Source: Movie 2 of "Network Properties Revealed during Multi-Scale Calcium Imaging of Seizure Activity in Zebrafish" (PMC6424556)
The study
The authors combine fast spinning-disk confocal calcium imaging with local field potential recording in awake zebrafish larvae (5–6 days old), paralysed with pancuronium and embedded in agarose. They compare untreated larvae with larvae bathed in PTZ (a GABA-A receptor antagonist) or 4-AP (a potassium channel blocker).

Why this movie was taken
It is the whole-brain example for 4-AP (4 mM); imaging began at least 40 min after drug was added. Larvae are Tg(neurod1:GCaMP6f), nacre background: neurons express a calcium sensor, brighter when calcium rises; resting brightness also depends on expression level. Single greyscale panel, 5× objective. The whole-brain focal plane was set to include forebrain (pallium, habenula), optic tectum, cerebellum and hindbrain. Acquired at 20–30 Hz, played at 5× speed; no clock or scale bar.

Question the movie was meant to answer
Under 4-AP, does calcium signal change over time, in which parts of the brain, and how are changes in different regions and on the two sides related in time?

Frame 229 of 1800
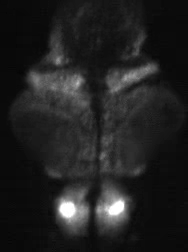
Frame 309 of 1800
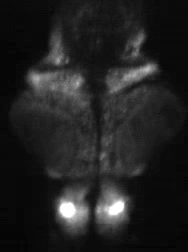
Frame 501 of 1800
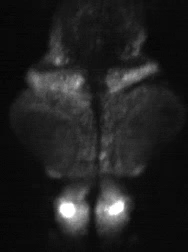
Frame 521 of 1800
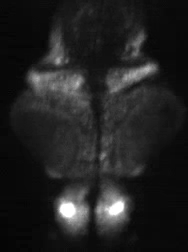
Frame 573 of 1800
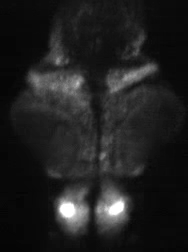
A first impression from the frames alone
Only the lateral cerebellum joins the hindbrain bursts, so both signals may come partly from the same granule cells. In the frames the outer part of each cerebellar wing brightens with the hindbrain columns (for example 462, 601, 717, 1437, 1757), while the medial cerebellum changes much less. The hindbrain reaches half-rise first in all nineteen full bursts, by one to three frames. Established knowledge: neurod1 is expressed in granule cells. Lateral and caudal granule cells (eminentia granularis, caudal lobe) send axons into the crista cerebellaris of the dorsal hindbrain, and 4-AP acts strongly on axon terminals. Inference: the columns may contain granule-cell axons, so the apparent hindbrain lead could be fast axonal calcium ahead of slower somatic calcium, not mossy-fibre drive. At 20-30 Hz the lag would be roughly 35-150 ms, which seems long for a single synapse. The 1330 event, with hindbrain firing and almost no cerebellar change in one wing, counts against a wholly shared origin.

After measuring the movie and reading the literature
Outer cerebellum follows hindbrain in 4-AP bursts
In one zebrafish larva given 4-AP, a side strip of the cerebellum reaches half-brightness about one and a half movie frames after the hindbrain columns in 19 of 19 full bursts, while the middle responds four to five times more weakly and later; whether the same granule cells make both signals is untested.

The decisive tests, imaging identified axons and somata or silencing lateral granule cells, cannot be run on these movies, so the proposed cause stays open. The observation is confirmed in one larva. In 19 full bursts the lateral cerebellum rises 29-30 grey levels and the medial zone 6-7, a raw ratio of 0.21-0.25, so baseline brightness does not explain it. The active zone is a caudolateral strip. 'Only' overstates it: the medial zone follows in 18 of 18 measurable bursts, weakly, slowly and 5-6 frames later. The hindbrain column reaches half-rise first in 19 of 19 bursts on each side, by about 1.7 frames; at 80% of peak it leads in 17 and 18 of 19. My copy has every third frame, so the sign is firmer than the size. Motion and saturation do not explain it.

The reader proposed that one granule-cell population makes both signals, its axons lighting before its somata. The projection is real: caudolateral granule cells reach crest cells in the dorsal hindbrain. At 20x the column region holds a smooth neuropil-like strip beside cell bodies, so some axonal signal is plausible.

Against it as the cause of the lead: 4 smaller events show hindbrain activity with disproportionately little lateral cerebellum, and at 20x the lateral patch is itself smooth and coherent (0.87-0.88 against 0.50-0.53 medially), so axon against soma may be the wrong contrast. Against my own reading: a short low-pass filter fits as well as a delay; the left caudal column end leads by only 0.66 frame (14/19), which could suit axonal spread; and at 20x hindbrain and lateral cerebellum are only weakly coupled. The PTZ movie is mixed: in the first event cerebellum is first at 5-25% of peak and hindbrain at 35-80%; in the second, cerebellum is first at 10-80%. It neither repeats nor cleanly reverses the lead.

I put 0.45 on a hindbrain-linked network recruiting the caudolateral cerebellum, 0.3 on a common third source and 0.2 on the axon-before-soma account. Direction of drive and cell identity are inferred.

The source paper reports and plots cerebellar and hindbrain transients under 4-AP as whole regions; its onset analysis is PTZ only, and Figure 5 uses the cerebellum as one reference trace. Earlier 4-AP imaging found cerebellar and vestibular activation. What remains new is a lateral/medial split and a short lag in one fish, of modest interest.

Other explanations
1. Same granule cells, column = fast axonal calcium, cerebellum = slower somata (reader): 0.2 as main cause of the lead; a partial axonal contribution to the column is likelier. For: caudolateral granule cells are Neurod-positive and project to dorsal-hindbrain crest cells; smooth strip in the 20x column; low-pass fit equal to delay; left caudal column later than the rest. Against: 4 hindbrain-dominant events; the 20x lateral patch is itself smooth and coherent (0.87-0.88 vs 0.50-0.53 medially), so it looks like neuropil rather than somata. PTZ is MIXED, not a reversal: in event 1 lateral cerebellum is first at 5-25% of peak on both sides, but hindbrain is first at 35-80%; in event 2 cerebellum is first at 10-80%, with near ties at 5% (L 0.2 frame cerebellum first, R 0.6 frame hindbrain first). This shows that the lead is not constant across conditions, in 1 other fish, and does not refute axonal speed under 4-AP.
2. Third source drives both at different delays: 0.3. Fits all lags and the hindbrain-dominant events; cannot be tested here.
3. Artefact of motion, saturation, codec or display: 0.05 (left-right lags small).
4. Medial weakness from baseline: rejected (absolute ratio 0.21-0.25). Medial weakness as asynchronous cells averaged out: plausible (low medial coherence and separately active cells at 20x).

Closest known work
Nearest: PMC6424556 (opened; source), same cerebellum and hindbrain transients under 4-AP. Left as new: the lateral/medial split and the 4-AP lag, in one fish.
PMC5529444 (opened by keyword): 4-AP light-sheet profiling, increases in tectal, cerebellar and vestibular centres; different line, age and dose; no burst-by-burst lag in the passages read.
PMC4599943 (opened by keyword): eminentia granularis granule cells project to both sides' crest cells, caudal-lobe cells to the same side; Neurod as marker; no activity.
PMC13249537 (opened by keyword): same projection at 5 dpf; no activity.
PMC6664352 and PMC9139036 (not opened, abstracts only): axonal versus somatic calcium; PTZ onset by region.

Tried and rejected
First half-rise routine let its window reach the preceding burst and gave false medial lags of about -35 frames; replaced by onset-anchored measurement (a check crashed). Delay against low-pass did not discriminate. Event laterality, hindbrain against cerebellum: rho 0.37, p 0.12, inconclusive. 20x lags: same-side derivative correlation 0.29 at zero lag on the left, 0.14 or less elsewhere, no consistent lag. 'PTZ reverses the order', from low levels only, was withdrawn after all levels were measured. No time metadata in the files. The idea that the movie keeps every fifth frame was dropped because PTZ event lengths fit unthinned frames.

